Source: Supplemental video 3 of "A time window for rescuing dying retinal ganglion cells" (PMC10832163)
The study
The authors expose purified primary rat retinal ganglion cells in culture to ethanol to trigger cell death, film individual living cells, and test whether injured cells recover when the ethanol is washed out.

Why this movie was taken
It is part of the basic description of phosphatidylserine (PS) exposure in cells treated with ethanol (5% vol/vol). Annexin A5-FITC (green) is in the medium throughout and binds PS exposed on the outer face of the plasma membrane. One green channel, one panel. The methods describe spinning disk imaging, each image a maximum projection of 10 planes 1 µm apart, one every 10 min, with initial images taken before ethanol. The printed clock (h:min) runs from 00:00 to 05:50. The moment of ethanol addition is not marked; no scale bar is visible in the frames supplied.

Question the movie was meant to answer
Does PS become exposed on these cells, and if so, when, where on the cell, and how does the signal change over time?

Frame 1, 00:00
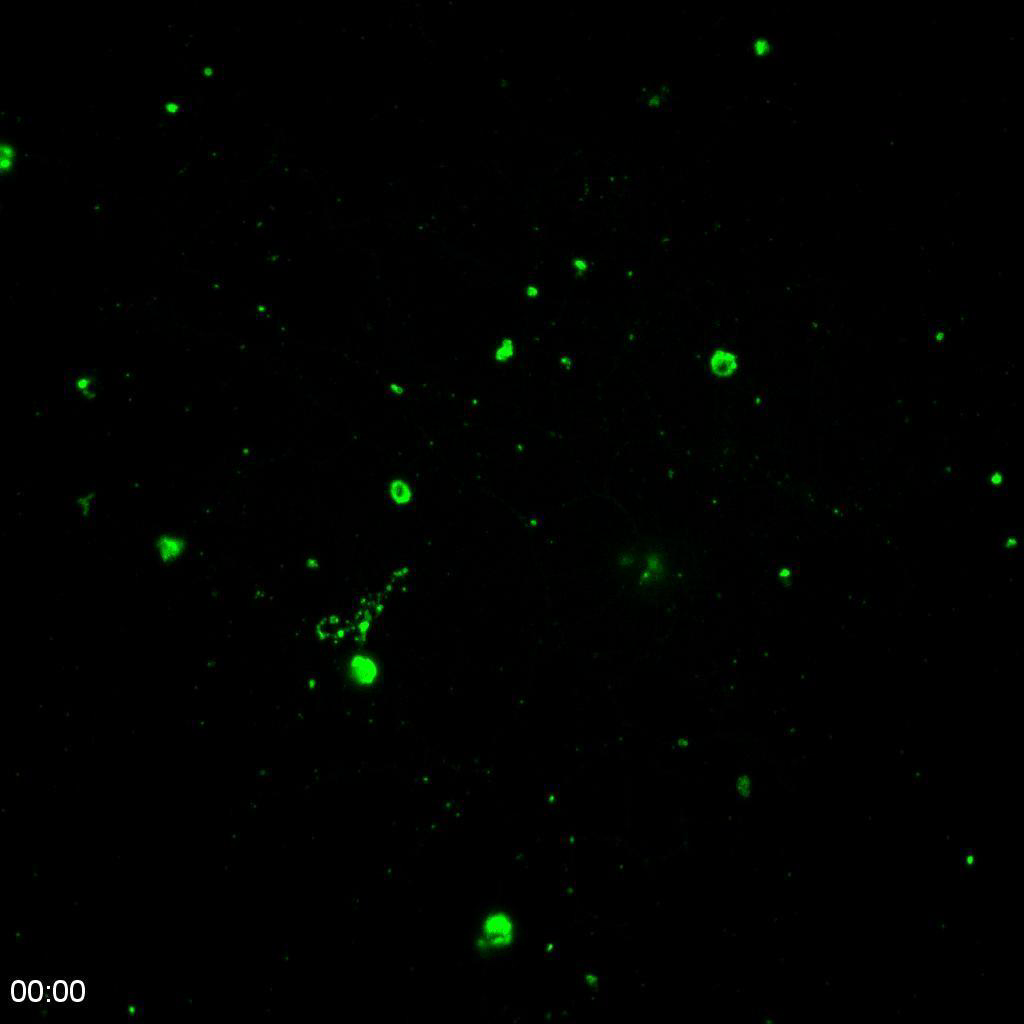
Purified retinal ganglion cells, neurons that extend long processes in culture, normally confine phosphatidylserine (PS) largely to the inner leaflet of their plasma membrane, though some surface PS has been reported on untreated cultured rat ganglion cells, mainly on the cell body (PMC8448818). In other cells, ATP-driven flippases pump PS inward, and death signalling exposes it when caspases or calcium activate scramblases and flippase activity falls. Annexin A5, bound through calcium, reports PS on the outer face, but it also enters a ruptured cell and labels inner membranes, so signal alone does not separate apoptosis from lysis. The experiment asks whether ethanol breaks this asymmetry, and in which part of the cell first.

At 00:00, probably before ethanol, a minority of objects already bind annexin strongly: ring-outlined round bodies, a few filled ones, and a string of beads that looks like a fragmented process. These are probably cells and debris that died during purification or culture, and they serve as a built-in positive control showing that the probe works. The intact neurons should be nearly invisible, and most of the field is indeed dark. A weakly labelled cluster right of centre has a faint halo, and a barely detectable process arches from it and divides into thin branches, so a living neuron with only a trace of signal probably lies there. That trace could be a little surface PS or plain background, and without a transmitted-light channel the health of unlabelled cells cannot be judged.

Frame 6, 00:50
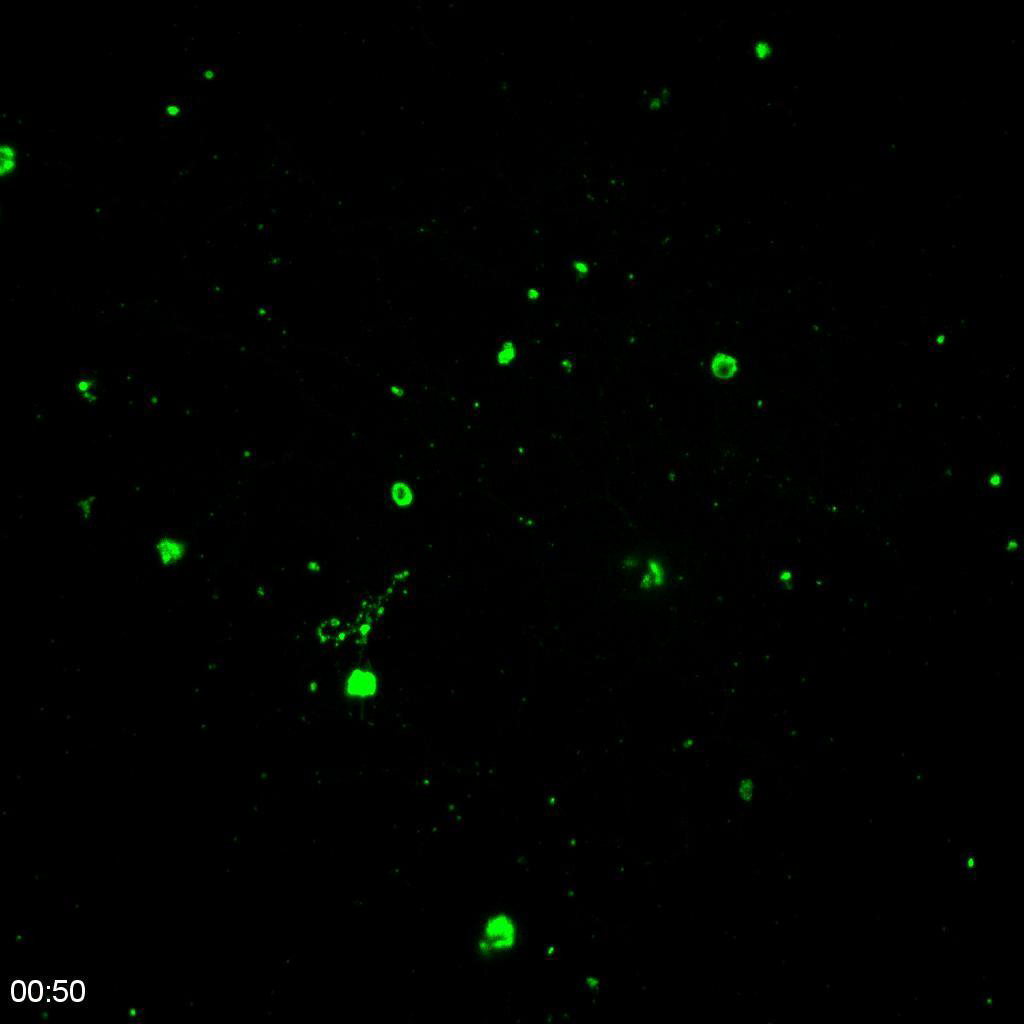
The neurons across the field still show no new annexin-binding membrane after 50 minutes. The bodies labelled at the start remain labelled, and no previously dark soma or process has lit up. Because the time of ethanol addition is unmarked, this could be baseline or a lag before PS is exposed.

The one clear change is mechanical. The filled, annexin-bright cell beside the beaded process moves away from the beads by roughly half its diameter within the first 20 minutes, then stops. It becomes squarer, and faint strands lead from it both toward the beads and away from them. The cell is probably being pulled along a taut neurite, by the cytoskeleton or by elastic recoil as an attachment gives way. Since it was already labelled, its movement does not mark the onset of PS exposure.

The diffuse cluster sharpens and blurs between time points, and the other labelled bodies brighten and dim in the same frames, so its apparent brightening is focus. Its faint branching processes persist through the interval, which supports a living neuron whose membrane carries at most a trace of PS.

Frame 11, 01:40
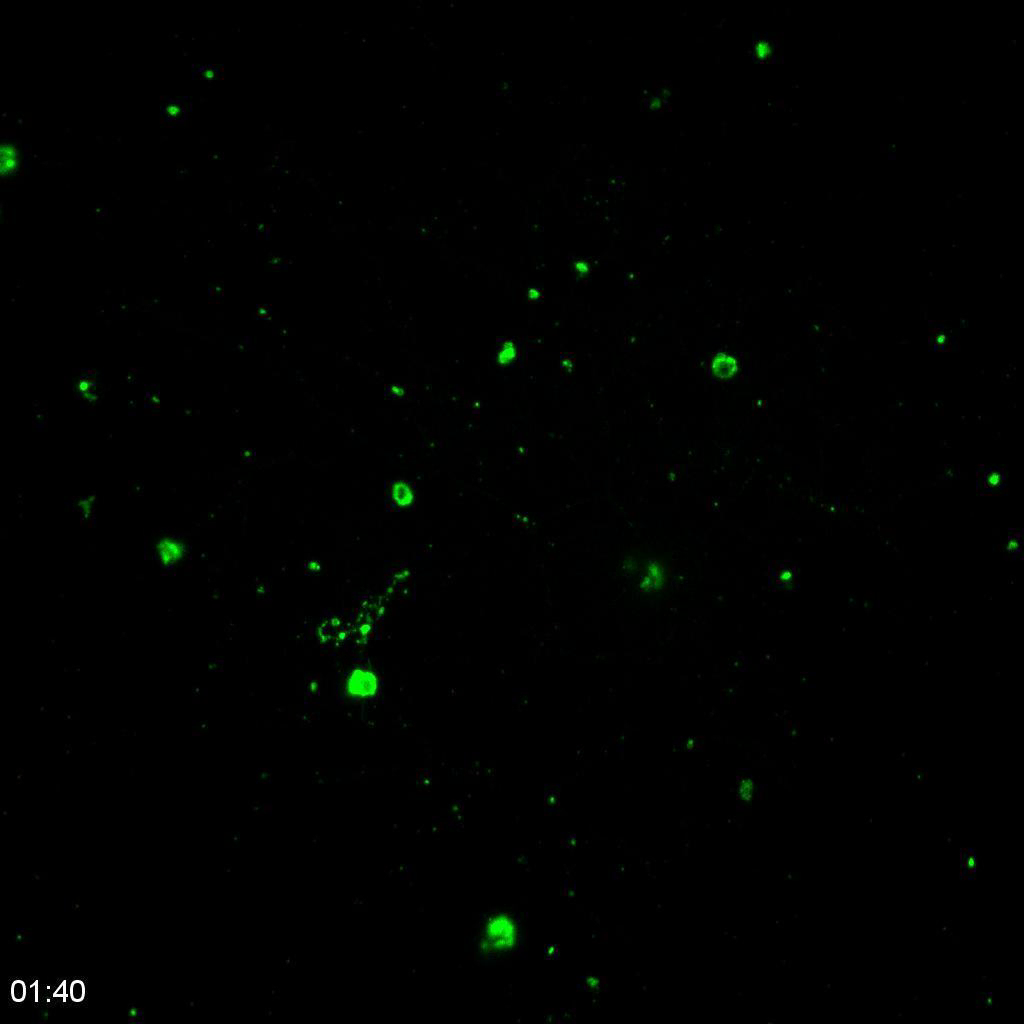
The neurons still keep PS hidden from annexin at 1 h 40 min: no previously dark soma or neurite has become labelled. The bodies that were already positive all dim by roughly a tenth to a fifth after 00:50, together and without changing shape, which points to a slight focus change or some bleaching and not to PS returning to the inner leaflet. They remain bright, so loss of the probe is not hiding a new signal.

If ethanol is already present, this delay would argue against it simply disordering the bilayer and letting PS flip at once. A slower route would fit better, such as falling ATP, calcium entry or caspase activation leading to scrambling. With the addition time unmarked, an extended baseline explains the quiet equally well.

The filled cell beside the beads stays where its earlier shift left it, as expected if tension was released and its remaining attachments now balance. The diffuse cluster becomes blurrier and dimmer by 01:00, when the dead bodies dim too, and only partly sharpens afterwards, so it shares their optical change. The thin processes around it remain just traceable, so the neuron still appears to be in place.

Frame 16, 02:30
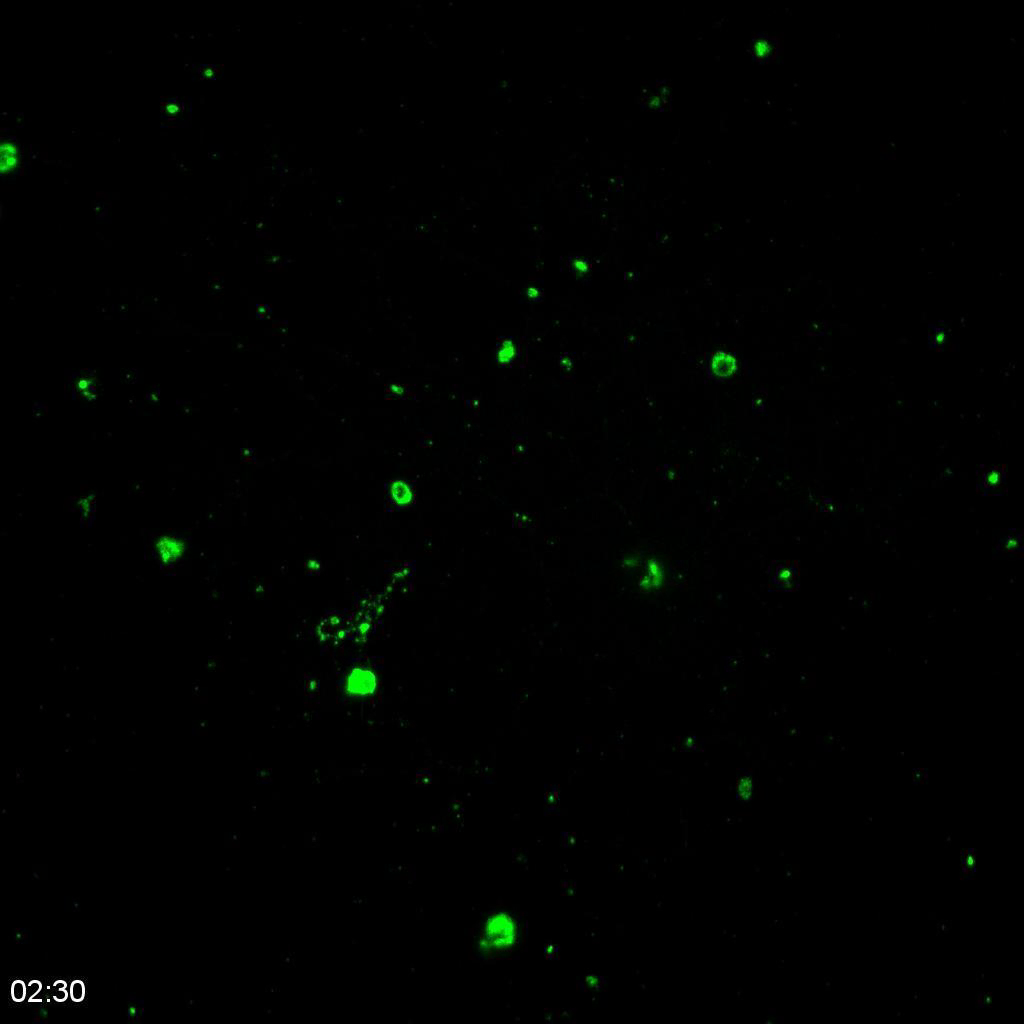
The neurons still show no new PS exposure at 2 h 30 min: no dark soma or neurite has acquired annexin, and the beaded process has neither lengthened nor gained beads. A wave of fragmentation spreading along that neurite would have changed it, so its breakdown was probably complete before filming began.

The squared-off cell beside the beads appears to fill in at its centre by about 02:00, but it was just as filled between 00:20 and 00:50, and other labelled bodies brighten slightly in the same frames. This is therefore a return of focus, and it gives no evidence that annexin is slowly entering a leaky cell. The outline and position of that dead cell hold.

The diffuse cluster sharpens with the rest of the field and resolves into a few separate patches. These could be debris lying on a neuron, or small areas of its own surface that already expose PS. The faint branching arbor around them is unchanged, so the neuron beneath probably still has most of its PS turned inward.

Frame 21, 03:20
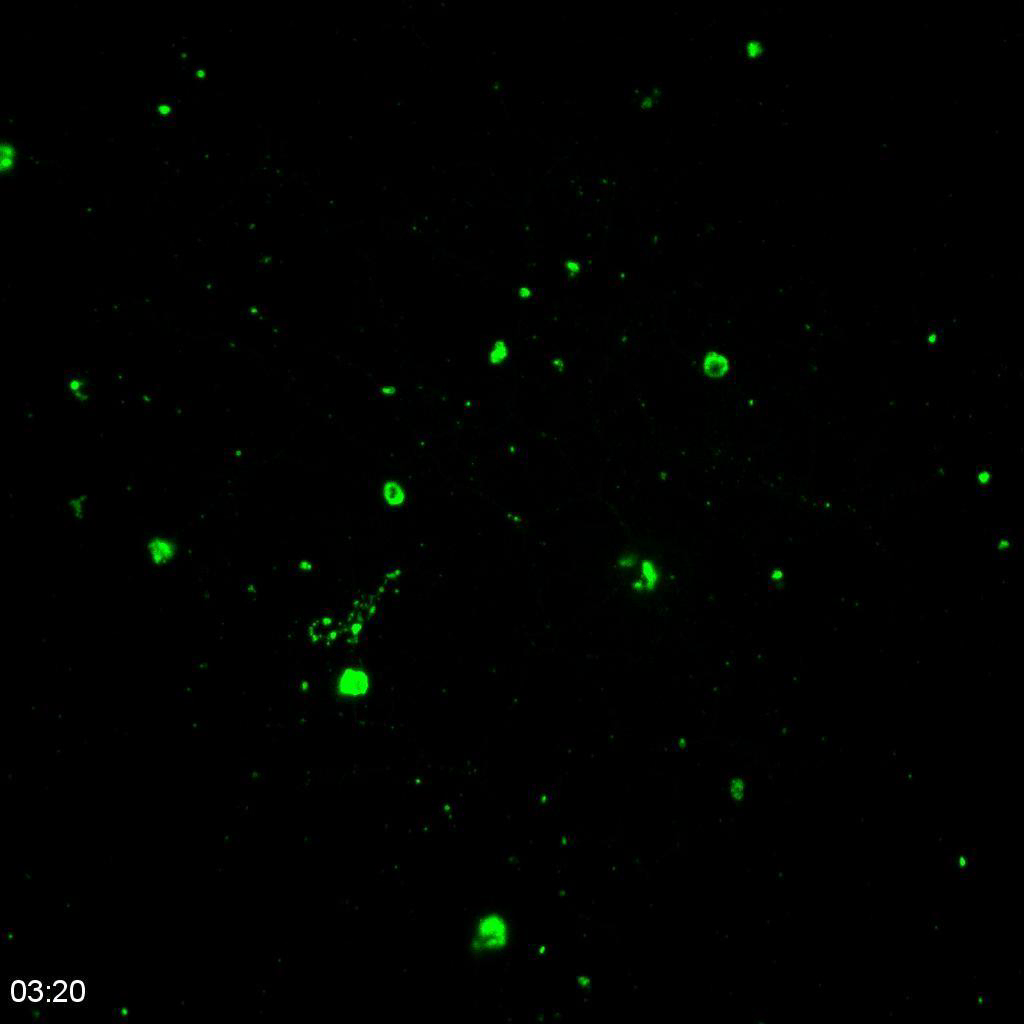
The central neuron probably begins to expose PS now, at the patches on its cell body, while the rest of the field stays quiet at 3 h 20 min. The patches brighten about 1.6-fold between 02:50 and 03:20 and pass every earlier focus-related peak, whereas most of the already labelled bodies change by less than about a tenth. Focus alone therefore does not explain the gain. The patches remain separate as they strengthen, which fits local exposure or entry at a few sites, or more annexin binding to debris attached there. No new soma outline or neurite is clear yet.

Between 02:50 and 03:00 all the cells shift together by about a third of a dead cell's diameter and several labelled bodies brighten slightly, so the dish or stage moved and focus improved. This could reflect handling such as ethanol addition, but also simple drift, so it cannot set time zero. Part of the first step in the patches belongs to this refocusing; the continuing rise at 03:10 and 03:20 does not.

The squared cell and the beaded neurite keep their relative positions, so the earlier pull has not resumed and fragmentation is not visibly spreading.

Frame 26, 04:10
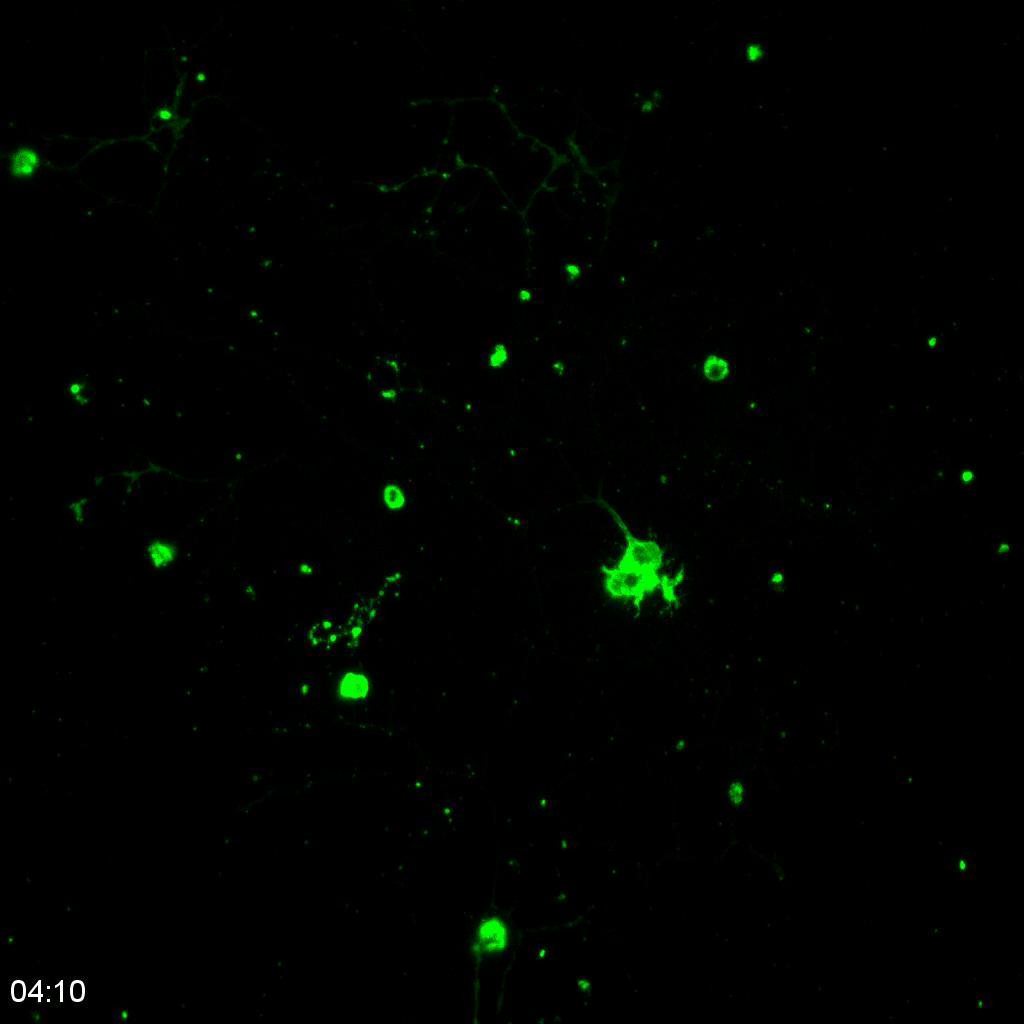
The central neuron now makes PS accessible to annexin on both its cell body and its outer branches. At 03:50 a faint outline appears around the old patches, and by 04:10 it is a bright, ragged-edged body with one stout process. Two rounded darker zones in it could be nuclei of two adjoining cells or thinner-labelled areas of one. The patches keep their places on this surface, so they were either early sites of exposure or debris attached to it.

Neurites near the top of the field also emerge at 03:50, far from the soma, and others at the periphery follow by 04:10. The stretches between them and the soma are still unlit, so exposure has started separately at the cell body and in distant branches, of this neuron or of its neighbours. The already labelled bodies hold steady, so this is not a general brightening. Most new neurites are continuous, so exposure precedes obvious fragmentation. Annexin may be only on the surface, or it may have entered the soma through a leaky membrane.

A body at the edge of the field, labelled from the start, is drawn inward by nearly its own width after 03:20, mostly by 03:50, before the neurites beside it light up at 04:00. By 04:10 it sits at the end of a labelled process pointing in the direction it moved, so a shortening or recoiling neurite probably pulled it. Mechanical change may thus slightly precede visible PS exposure there.

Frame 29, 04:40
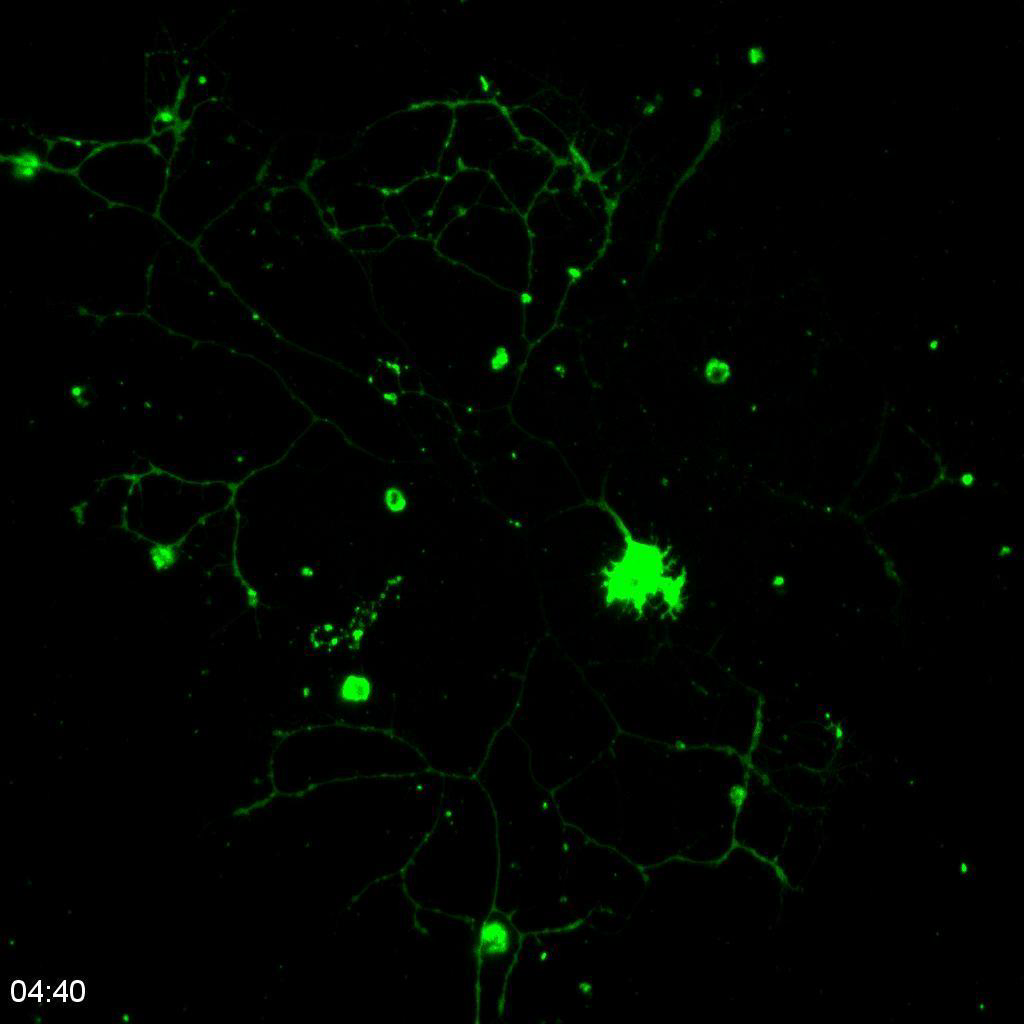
The central neuron keeps exposing PS, and annexin now outlines a branching neurite network across much of the field. Long stretches appear within 10 minutes, far too fast for growth, so existing neurites are becoming labelled. Bodies labelled from the start barely change, so this is not a general gain in brightness.

The arbors at the periphery brighten first, between 03:50 and 04:20, and the shafts leading from them toward the soma follow at 04:30 and 04:40. The shafts nearest the stout process are still the faintest. Exposure therefore appears to advance inward along the branches while the soma and the base of its process, labelled early, form a second starting point. Thin shafts could also simply cross the detection threshold later. Several shafts now lead toward the central cell, so the scattered arbors probably belong to one or a few neurons and need not be many cells responding together.

In the soma, the darker zones almost vanish by 04:30. Denser surface labelling, signal saturation or annexin entry could each explain this. The neurites stay largely continuous, with small beads, so their framework has not visibly fragmented.

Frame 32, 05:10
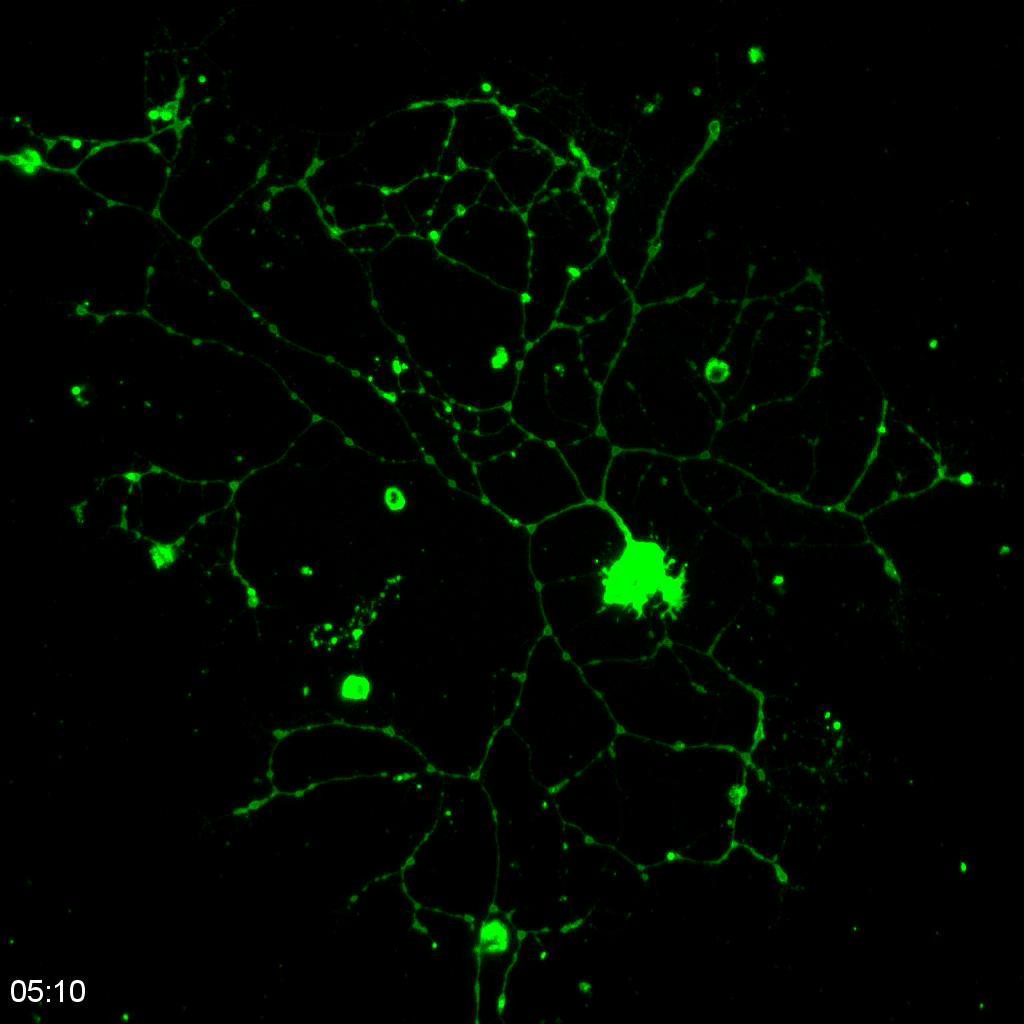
The central neuron now exposes PS along almost its entire arbor, and its neurites begin to change shape. By 05:00, annexin-labelled shafts join the upper, left, right and lower arbors to one stout process from the soma, so much of the network probably belongs to one neuron. Within it, exposure advanced inward: the upper arbor reached half its brightness at about 04:33, the trunk beside the soma only at about 04:59. Segments that end equally bright still differ by about 15 to 20 minutes between periphery and centre, so late detection of thin shafts does not explain the order. The soma and the base of its process were early too, and the two fronts met between them. Calcium or energy failure beginning in the far branches could cause this.

Shafts that are mostly smooth through 05:00 carry many swellings by 05:10, often at branch points. Some swellings have bright rims and darker centres, which favours annexin on the surface over flooding of the cytoplasm there. The fine fringe around the soma also shortens and partly rounds into small knobs, perhaps as its actin support fails.

PS exposure thus precedes widespread beading. In cultured rat ganglion cells, a calcium ionophore produces PS exposure, beading and soma swelling (PMC8448818); here the cause is untested. Most shafts still look continuous, so the arbor is deforming but has not clearly fragmented.

